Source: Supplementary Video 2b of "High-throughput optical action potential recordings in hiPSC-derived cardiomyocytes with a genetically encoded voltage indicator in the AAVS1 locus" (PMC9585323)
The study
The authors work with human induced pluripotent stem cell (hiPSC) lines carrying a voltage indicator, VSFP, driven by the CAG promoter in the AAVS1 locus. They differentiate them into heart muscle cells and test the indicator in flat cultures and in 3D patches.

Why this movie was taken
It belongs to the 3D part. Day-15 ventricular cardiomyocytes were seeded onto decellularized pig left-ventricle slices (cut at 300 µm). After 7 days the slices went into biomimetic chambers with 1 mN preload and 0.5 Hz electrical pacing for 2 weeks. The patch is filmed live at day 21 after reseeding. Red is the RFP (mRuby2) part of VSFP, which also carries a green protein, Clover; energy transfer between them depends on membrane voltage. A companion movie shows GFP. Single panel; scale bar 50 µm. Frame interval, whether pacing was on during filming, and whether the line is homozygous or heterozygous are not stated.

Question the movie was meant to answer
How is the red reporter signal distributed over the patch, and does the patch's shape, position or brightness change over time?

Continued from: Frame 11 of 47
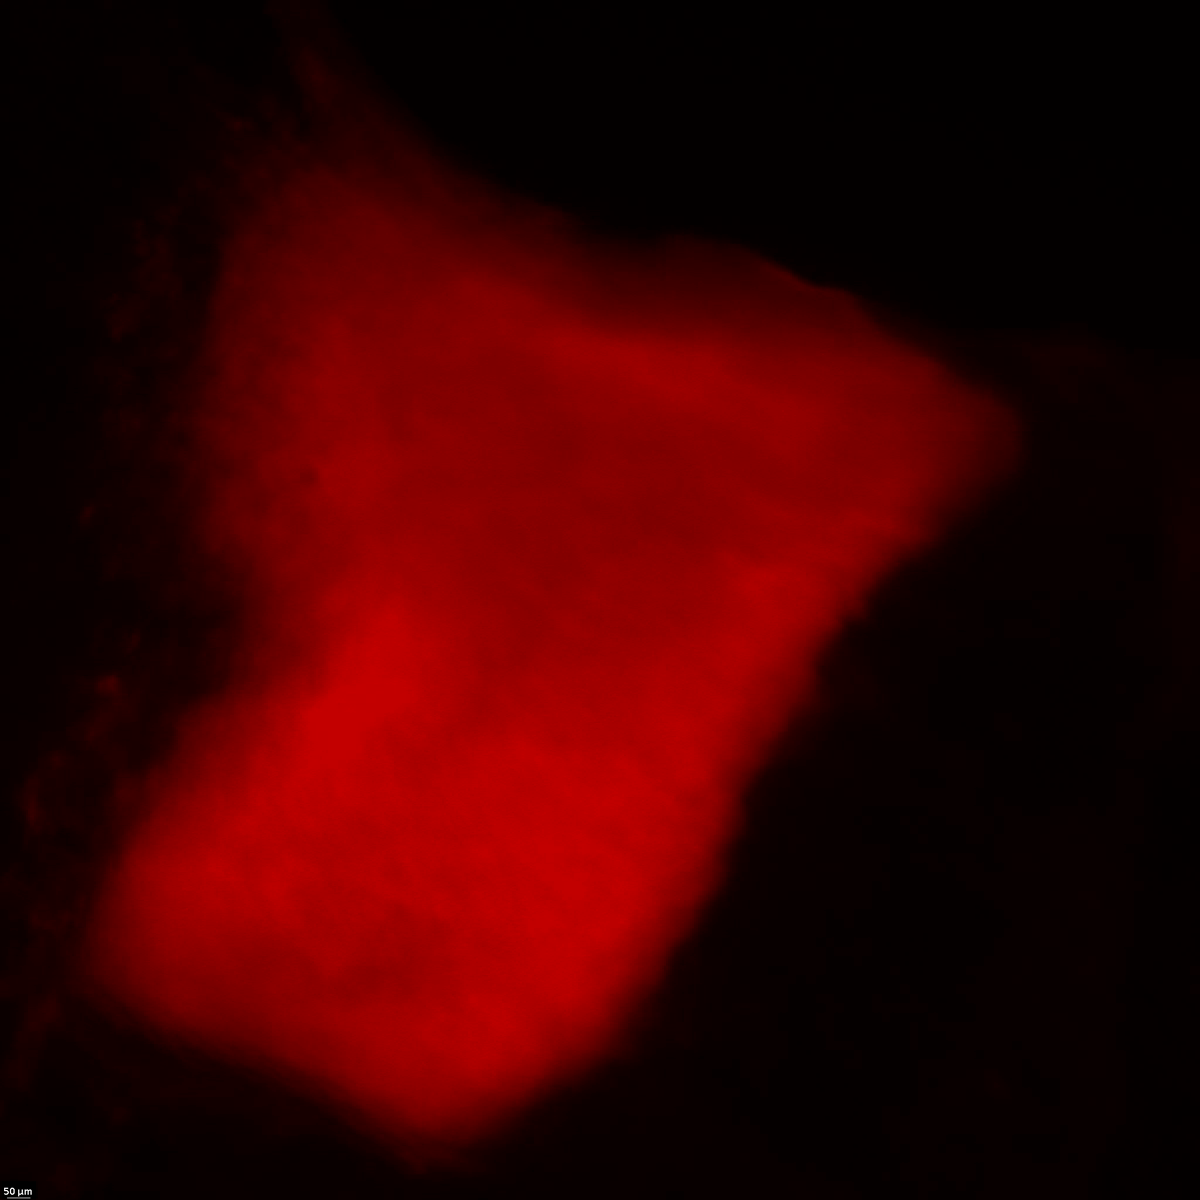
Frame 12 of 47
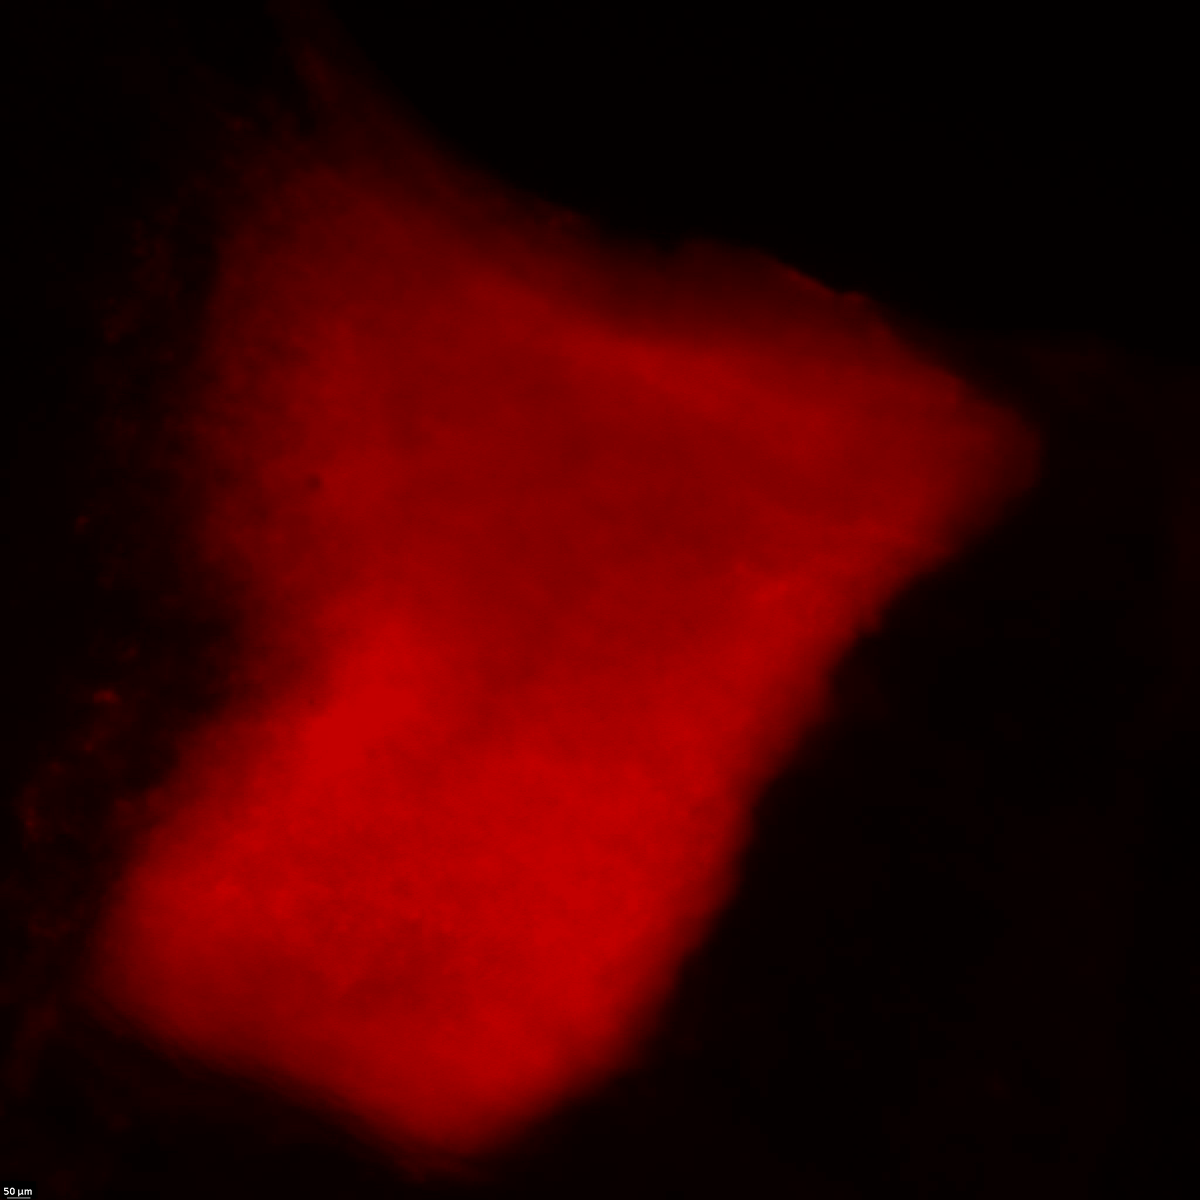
The cardiomyocytes let go and the whole patch returns to rest, completing another pull and release. The notched flank swings out by roughly 35–40 µm and the free corner by 50–65 µm, and the upper margin slides back about 45 µm. The upper half regains about 5% in area, so the muscle lengthens instead of simply sliding. As after the first pull, the full recovery fits within one frame interval, consistent with calcium removal and scaffold recoil. Repeated beating is now well supported, although three episodes cannot yet show whether it is regular.

The lower half swings back too: its long flank moves outward by about 30 µm, the opposite flank draws in by 25–40 µm, and the lower rim drops by 20–25 µm. Specks beside the patch slip about 20 µm toward its lower end. All these parts come within a few micrometres of their earlier resting positions, which argues against steady drift. Fine texture and the upper margin sharpen with relaxation. The small mRuby2 brightening of the upper half disappears as well, so it belongs to the contracted state, but this channel alone cannot say whether voltage, compression or focus caused it.

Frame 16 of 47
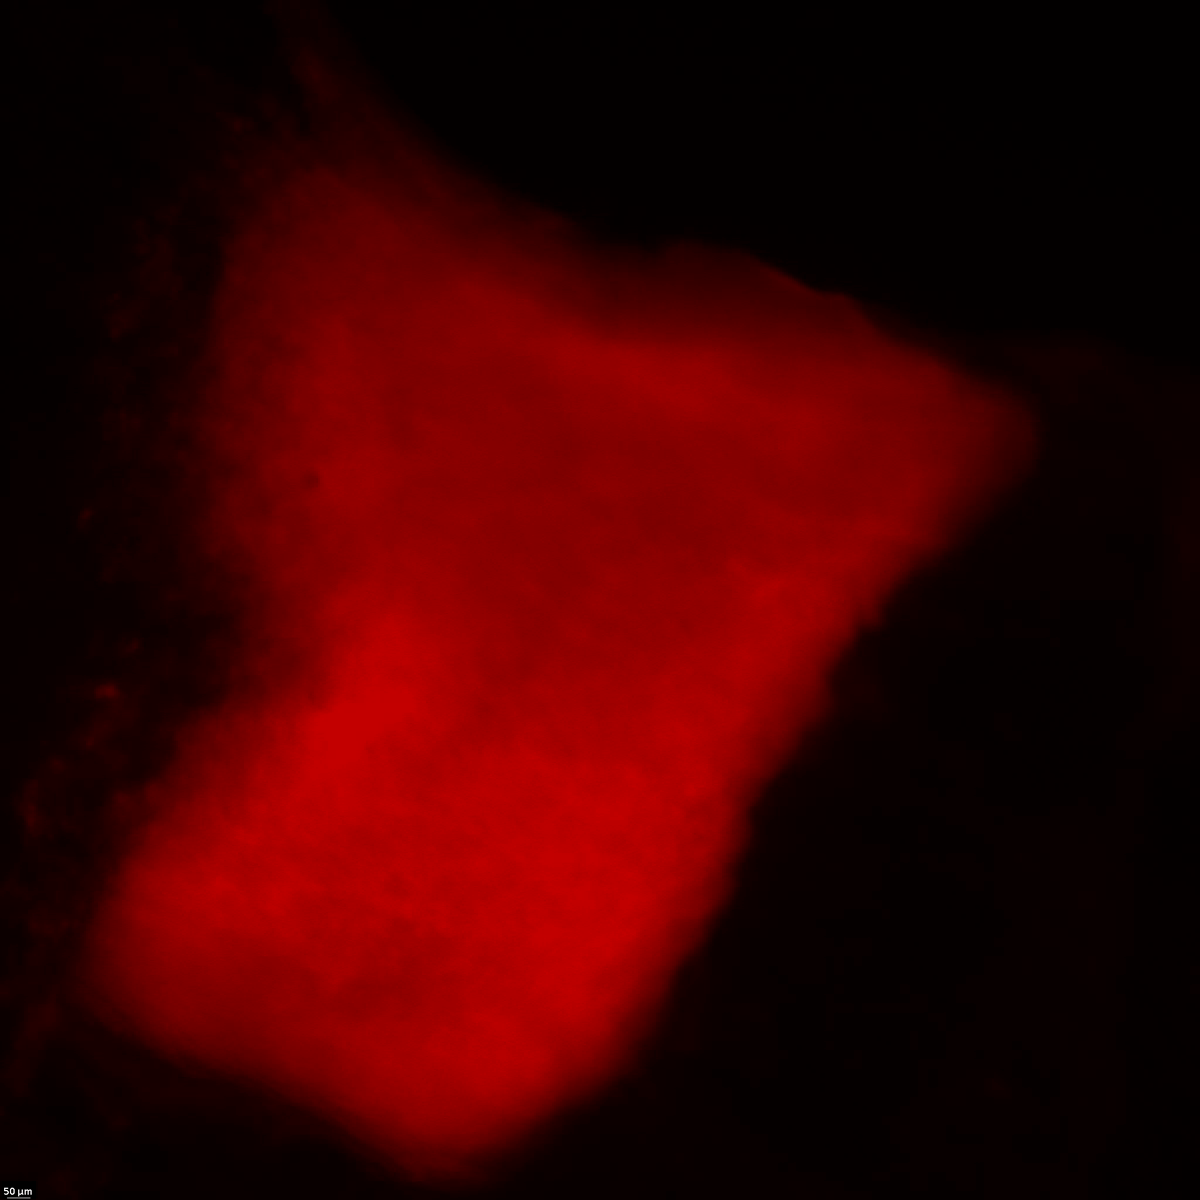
The upper half is again shortened while the lower half is not, repeating the out-of-step posture of frame 7. The upper margin has slid about 36 µm toward the opposite flank and the free corner has drawn in by roughly 25–35 µm, so the upper muscle is compressed by nearly 4% in area. The notched flank moves less than 10 µm, far less than in the two whole-patch pulls, and the rest of the long flank is within a few micrometres of rest. The frames between show the patch at rest, so this is a new beat, begun within the last interval, and not tension left from the previous one.

The lower end lengthens slightly instead of being pulled in: its tip, far corner and lower rim spread or blur outward by 10–20 µm or slightly more. That differs from the pull at frame 11, when the lower rim rose. The posture fits an upper half that still pulls after the lower half has relaxed and is stretched by it, though tilt may exaggerate the spread. Specks beyond the opposite flank have slid about 9 µm toward the upper end. The mRuby2 distribution is unchanged, with no separable voltage signal.

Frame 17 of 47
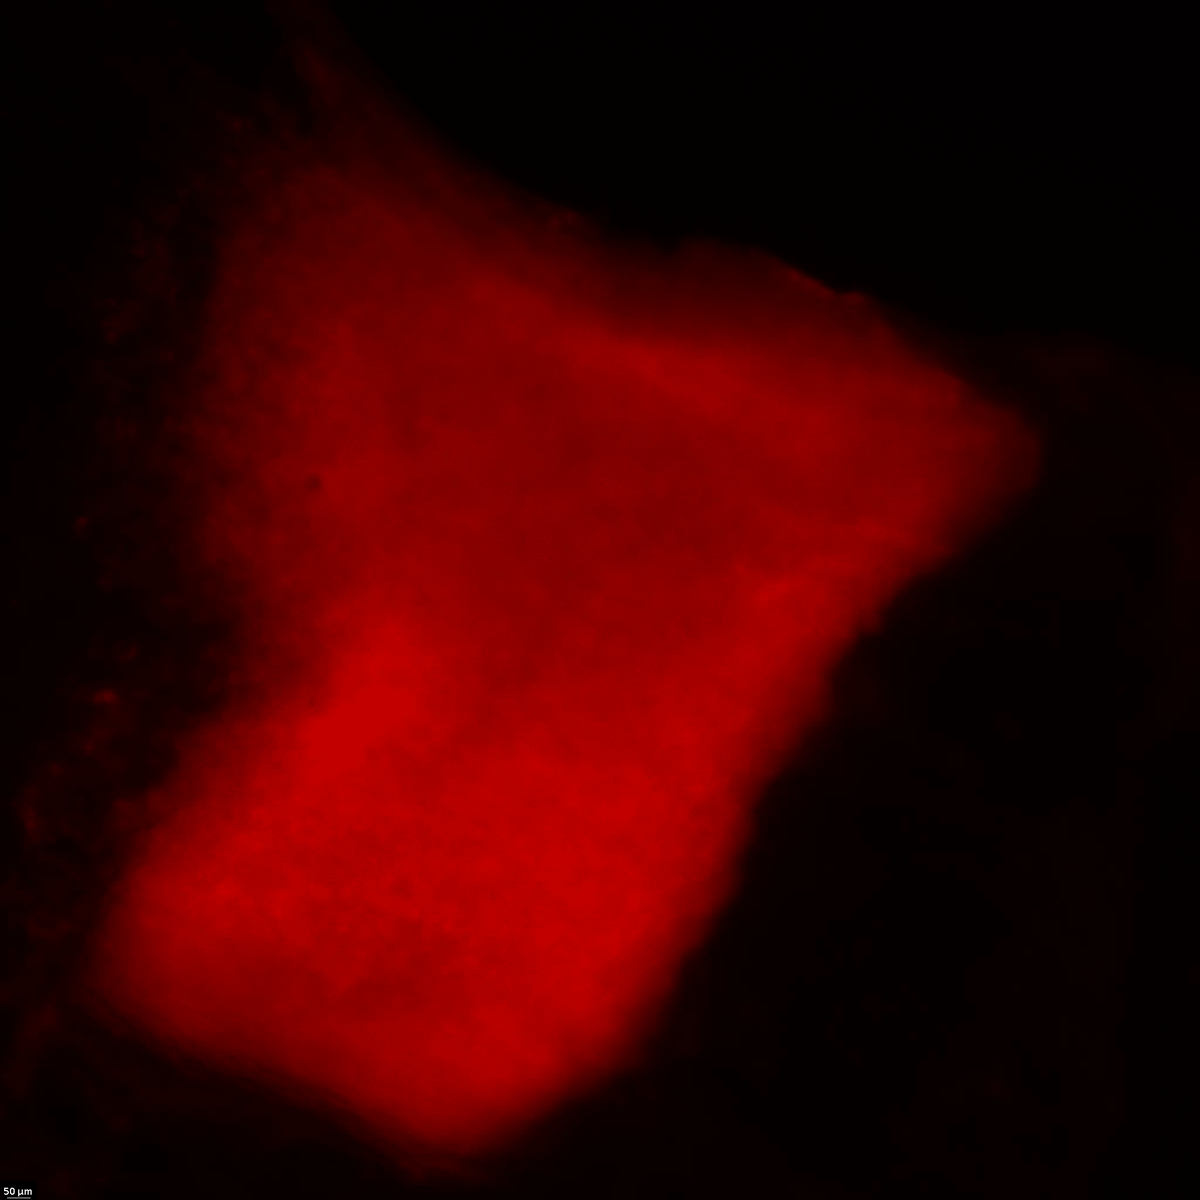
The upper half releases its shortening and the patch settles back at rest, much as it did between frames 7 and 8. The upper margin slides back toward the free corner by roughly 35 µm and the corner extends by 25–35 µm, while the notched flank, already near rest, moves less than 10 µm. The upper muscle regains nearly 4% in area, so the release is substantial although the long flank hardly shows it. Frame 16 therefore more likely caught the tail of a beat than its start, probably with the last cross-bridges detaching while the scaffold recoils.

The far lower corner, tip and lower rim draw in by 10–20 µm or slightly more and sharpen, opposite to the upper half, as expected if the lower end had been stretched by muscle that relaxed later. Specks and a dark spot inside the patch slip about 10 µm toward the lower end and end where they rested before. Fine texture sharpens, so tilt may explain part of the rim movement. The mRuby2 pattern shows no separable voltage-linked change.

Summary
The patch behaves as beating engineered heart muscle: it shortens briefly and returns to the same resting shape. In working cardiomyocytes, action potentials trigger calcium release, sarcomeres shorten and pull on the collagen scaffold, and calcium removal plus elastic recoil then lengthen the tissue. This movie shows only the tissue movement directly. By frame 2 the long flank has moved inward about 30 µm, and by frame 3 it has recovered. Frame 7 catches only the upper half shortened, with its margin displaced about 35 µm, and frame 8 is at rest. A larger whole-patch pull at frame 11 (notched flank 35–40 µm, corner 50–65 µm) reverses by frame 12, and frames 16 to 17 repeat the frame 7 to 8 sequence. Later frames continue the pattern: movement appears at 20, 25, 30, 34, 39 and 44, with the largest pulls at 25, 39 and 44 (upper margin about 65–85 µm). Tracked features in the other frames lie within about 5 µm of rest, which excludes steady drift or remodelling as the main motion. The frame interval is unknown, so times remain frame numbers.

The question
MRuby2 signal covers the whole patch, strongest in the lower half and along parts of both flanks, weaker in the upper middle and at the thin upper margin, and this pattern is stable throughout. Shape and position change reversibly in ten episodes. Brightness changes little: at rest the patch's mean mRuby2 signal rises by about 1.4% over the movie, so there is no net bleaching, and the companion Clover movie rises by a similar 1.2%. During whole-patch pulls mRuby2 rises by about 2–3% in the upper half and by roughly 1% or less across the interior. Motion and focus could explain this, so voltage reporting is not shown by this channel alone.

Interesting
First, the beats are nearly regular. The ten episodes are four or five frames apart, 4.67 on average. The companion Clover movie has the same average spacing and shows each beat in the same or the next frame number, as if the two channels were captured alternately. Confidence in rhythmic beating is high; whether it is paced is unknown. Frame times and recordings with pacing on and off would test this.

Second, the beat seems to pass through the patch unevenly. At frames 20 and 34 the lower half and long flank have started to shorten while the upper half is still; at 7, 16 and 30 the upper half is still shortened by about 2.5–4% in area while the lower half is at rest or slightly stretched. If the former are early and the latter late, as alternating capture implies, the lower half leads and is not merely towed, and the upper half relaxes last. Slow electrical spread, slower relaxation or uneven anchoring could cause this. Confidence is moderate, limited by tilt; faster imaging with 3D strain mapping would help.

Third, the two channels differ in a way that suggests voltage. In similar whole-patch pulls, with motion compensated, interior Clover falls about 3.6–4.1% (its frames 7, 16, 30) while mRuby2 rises about 0.7–1.1% (frames 2, 11, 39). In late postures the gap between them shrinks to about 0.6%. Related Clover–mRuby2 sensors show donor and acceptor signals on depolarization (PMC4654489). Confidence is low to moderate, because the channels caught different beats and focus or display scaling may differ. Simultaneous two-channel recording with contraction blocked would test it.

